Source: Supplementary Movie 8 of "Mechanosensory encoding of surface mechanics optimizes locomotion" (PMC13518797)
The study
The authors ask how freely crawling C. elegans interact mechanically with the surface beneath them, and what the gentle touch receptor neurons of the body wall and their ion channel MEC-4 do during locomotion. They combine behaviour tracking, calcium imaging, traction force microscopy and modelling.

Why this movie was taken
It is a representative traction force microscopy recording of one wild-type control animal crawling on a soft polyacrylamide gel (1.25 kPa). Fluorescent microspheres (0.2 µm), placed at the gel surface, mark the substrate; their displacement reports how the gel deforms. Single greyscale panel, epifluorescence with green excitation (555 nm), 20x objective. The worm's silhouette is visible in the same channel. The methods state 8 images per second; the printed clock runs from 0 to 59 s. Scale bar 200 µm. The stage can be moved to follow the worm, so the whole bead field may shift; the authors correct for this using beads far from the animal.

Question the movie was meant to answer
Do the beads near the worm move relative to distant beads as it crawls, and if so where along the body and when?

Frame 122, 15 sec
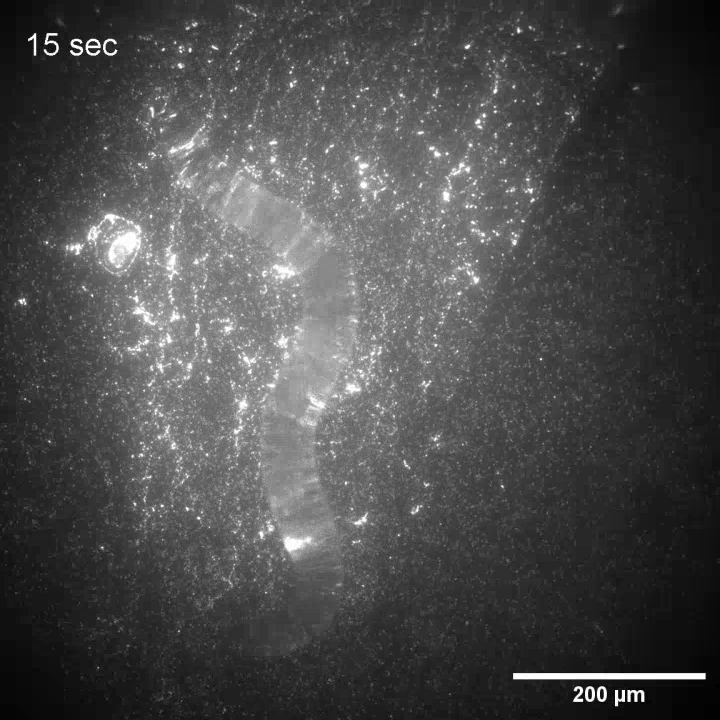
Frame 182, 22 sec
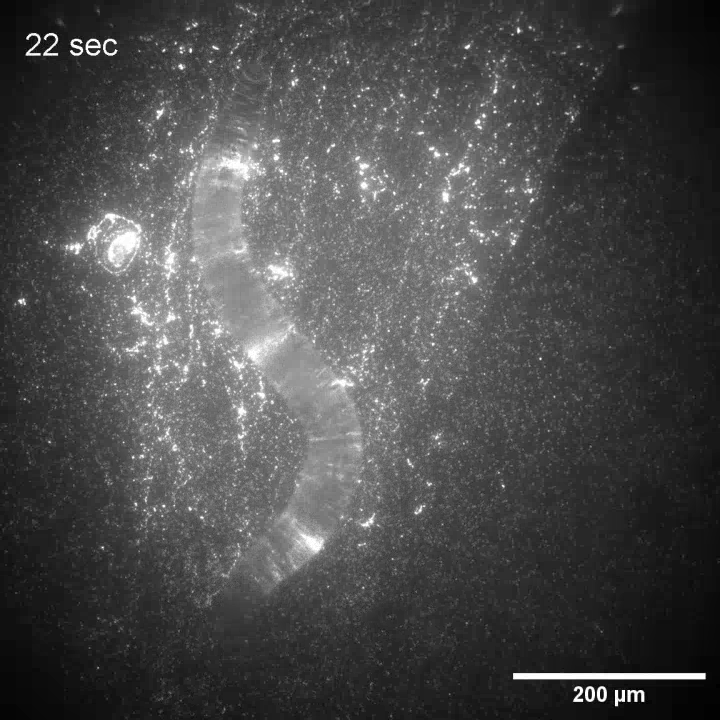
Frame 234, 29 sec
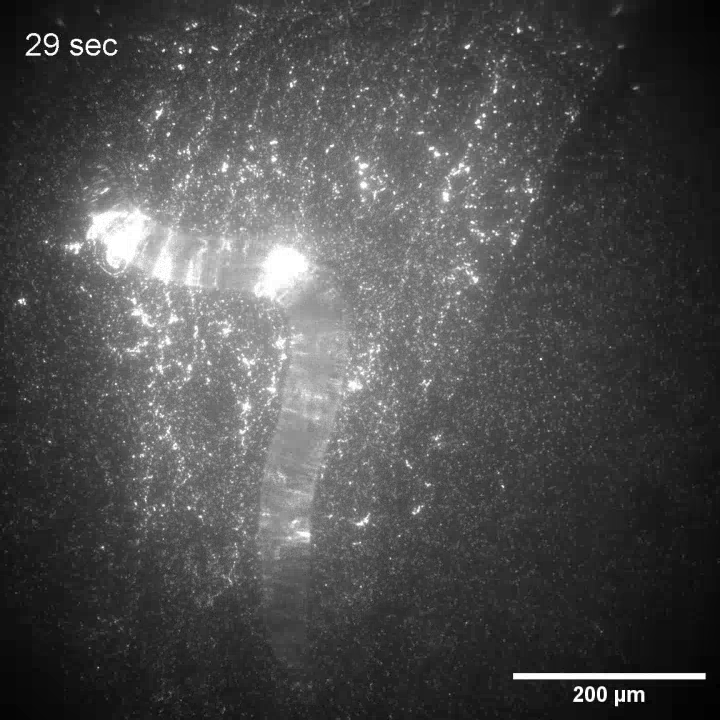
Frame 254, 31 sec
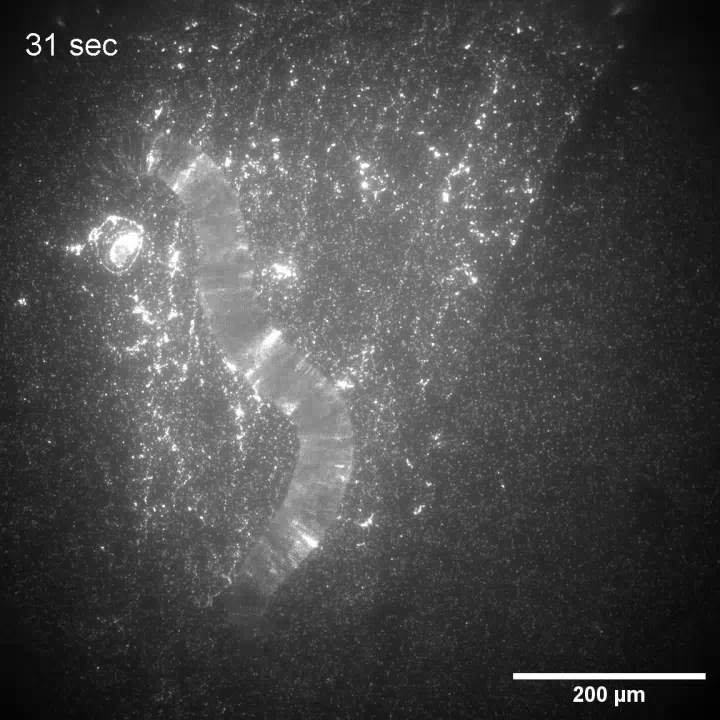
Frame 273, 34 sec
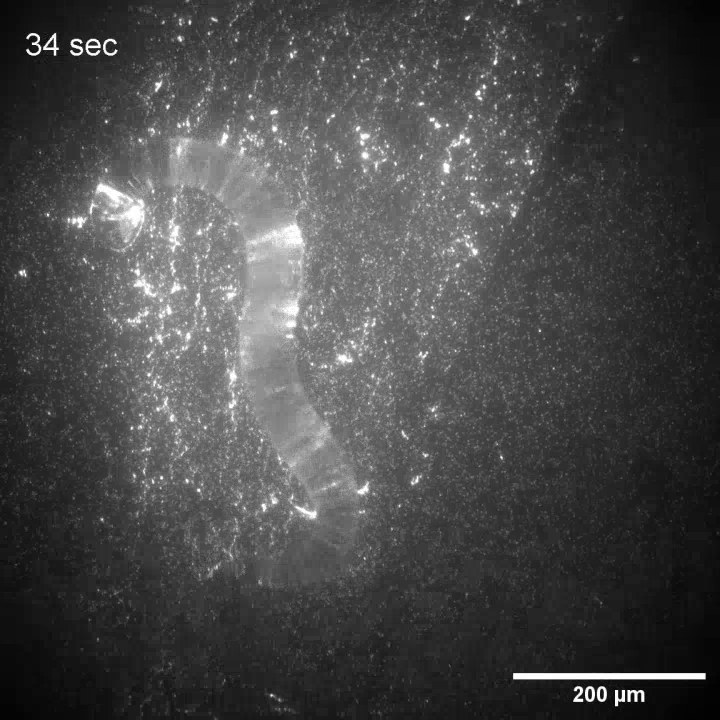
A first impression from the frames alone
The undulation rhythm roughly halves in frequency near 22-24 s, and the slow rhythm is itself regular. The notes treat the deep head bends as interruptions of a 5 s rhythm. The contact sheets suggest a switch between two repeating rhythms. The S posture with a convex rear bulge recurs at about 12, 17 and 22 s, then at about 31, 41 and 51 s. The hooked posture recurs at about 36, 47 and 58 s, and the 'head past the object' posture at about 37-39, 49 and 59 s. The cycle therefore goes from about 5 s to about 9-11 s and stays there while head bends are deeper. The first long hook is forming by 24-25 s, before overlap with the object (about 27-28 s) and before the first clear stage movement (about 34 s), so neither can easily have started it. Possible causes are a change in motor state, a proprioceptive delay because deeper bends take longer to complete, rising resistance as the liquid film dries, or fatigue or light exposure. A discrete change would matter for the touch neurons, because it would change how often the skin is loaded.

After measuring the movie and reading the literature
A crawling worm's body waves slow by half
During a one-minute recording, one worm on a soft gel lengthened its body-wave cycle from about 5 seconds to about 8 and then about 10.5 seconds, and the first late bends came about one to four seconds before its nose visibly reached a nearby object.

The tests that would settle the cause could not be run: there is no second traction movie, no neural recording of this animal and no measure of load. What follows is one animal, with about three fast and four slow cycles.

The worm crawls almost on the spot, sending bends from its upper (head) end to its tail. It blurs the bead speckle beneath it, so I traced its midline by texture in 477 of 480 frames and built a curvature kymograph.

The slowing is real. From 9 to about 21 s a bend repeats about every 5 s, then about every 8-9 s until 40 s, then about every 10-11 s. Recurrence of the whole posture gives the same lags. No 5 s whole-body cycle continues, so the postures were not aliased.

The sharper claim, one switch to a fixed slow rhythm, does not hold. A steadily lengthening period fits better than one step, and two steps fit best, by a margin too small to decide. The first nine seconds contain backward or stalled waves. Some late rear intervals are short and some recurrences weak.

Order of events is the most useful result. At 10 of 10 body positions, a half-bend already outlasted all its predecessors of the same sign by about 22.5-25.5 s. The nose visibly reaches the bright object at about 26.5-27 s, and the stage moves after 33 s. So visible contact and stage motion did not start the slowing. Deeper bending is less clearly excluded: the first late bend was deeper at 5 of 10 positions and not at the other 5. The wave also became longer relative to the body, opposite to what rising drag usually does.

In 2 of 4 other movies, both controls, the period rose about two-fold for several seconds and then recovered. None of the 4 stayed slow, none is a traction recording, and one mec-4 movie was too coiled to use.

In the text I read, the paper uses this movie for traction and does not mention a rhythm change. Supplementary Fig. 10 pools traction over time. The main figures, including the kymograph in Fig. 8f, were not available. Sudden changes of wave parameters and of motor state within one animal are already published.

I read this as ordinary, probably spontaneous, frequency modulation; the cause is inferred. A modest practical point remains: averaging traction over this minute mixes bending rates that differ about two-fold.

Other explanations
1) Progressive slowing from rising resistance (drying film), fatigue or light, about 20%. For: linear drift of the period beats one step and is not far behind two (BIC -53.0, -49.7, -57.6). Against: about three cycles near 4.8-5 s, then a rise to 8-9 s in one cycle; wavelength rises whereas higher load normally shortens it (established knowledge). Load and film not measured; the bead colour was chosen to limit light effects.
2) Deeper bends take longer (proprioceptive), about 15%. For: depth and period rise together later, and the first late bend is deeper at 5 of 10 positions. Against: not deeper at 5 of 10, and the first late head bend is on the side opposite the later hook.
3) Contact with the object, about 5% as starter, more as later contributor. Against: 10 of 10 positions overdue before visible contact. For later: nose and body overlie it in the 8-10 s cycles. Chemical or unseen nose contact before 26.5 s is not excluded.
4) Artefact, about 5%. Aliasing excluded by every-frame analysis, stage still at onset. An unrecorded frame-rate change cannot be independently excluded (the curvature-rate test is weak).

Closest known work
Nearest opened: PMC3391229 (passages read). Crawling as piecewise-harmonic curvature with sudden changes of amplitude, wavevector and phase. Same: abrupt change of wave parameters within a run. Different: agar with little slip; frequency is not named among the jumping parameters. Left as new: only one example of a frequency change in steps on a soft gel.
PMC3699835 (passages read): abrupt switching between active and quiet wakefulness, gradual modulation of bend frequency and velocity. Different: epochs of 1-100 min, late larvae to young adults, states defined by forward/dwelling fractions.
PMC3610905 (not opened, abstract): roaming, dwelling and quiescence with a continuum between them.
PMC8560089 (not opened, abstract): relaxation oscillator model of the rhythm; a possible basis for linked amplitude and period.
PMC13518797 (source, opened).

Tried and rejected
Intensity-ratio background subtraction gave patchy masks. A first skeleton run printed nothing. Eigenmode phase was distorted by changes of mean bend, so periods rest on crossings and recurrence. Aliasing: rejected. Visible object contact as starter: rejected on order of events. Single clean step to a fixed rhythm: not preferred. 'The first late bend was no deeper': withdrawn, since it was deeper at 5 of 10 positions. Centroid displacement depends on bend phase, so no slip claim is made.

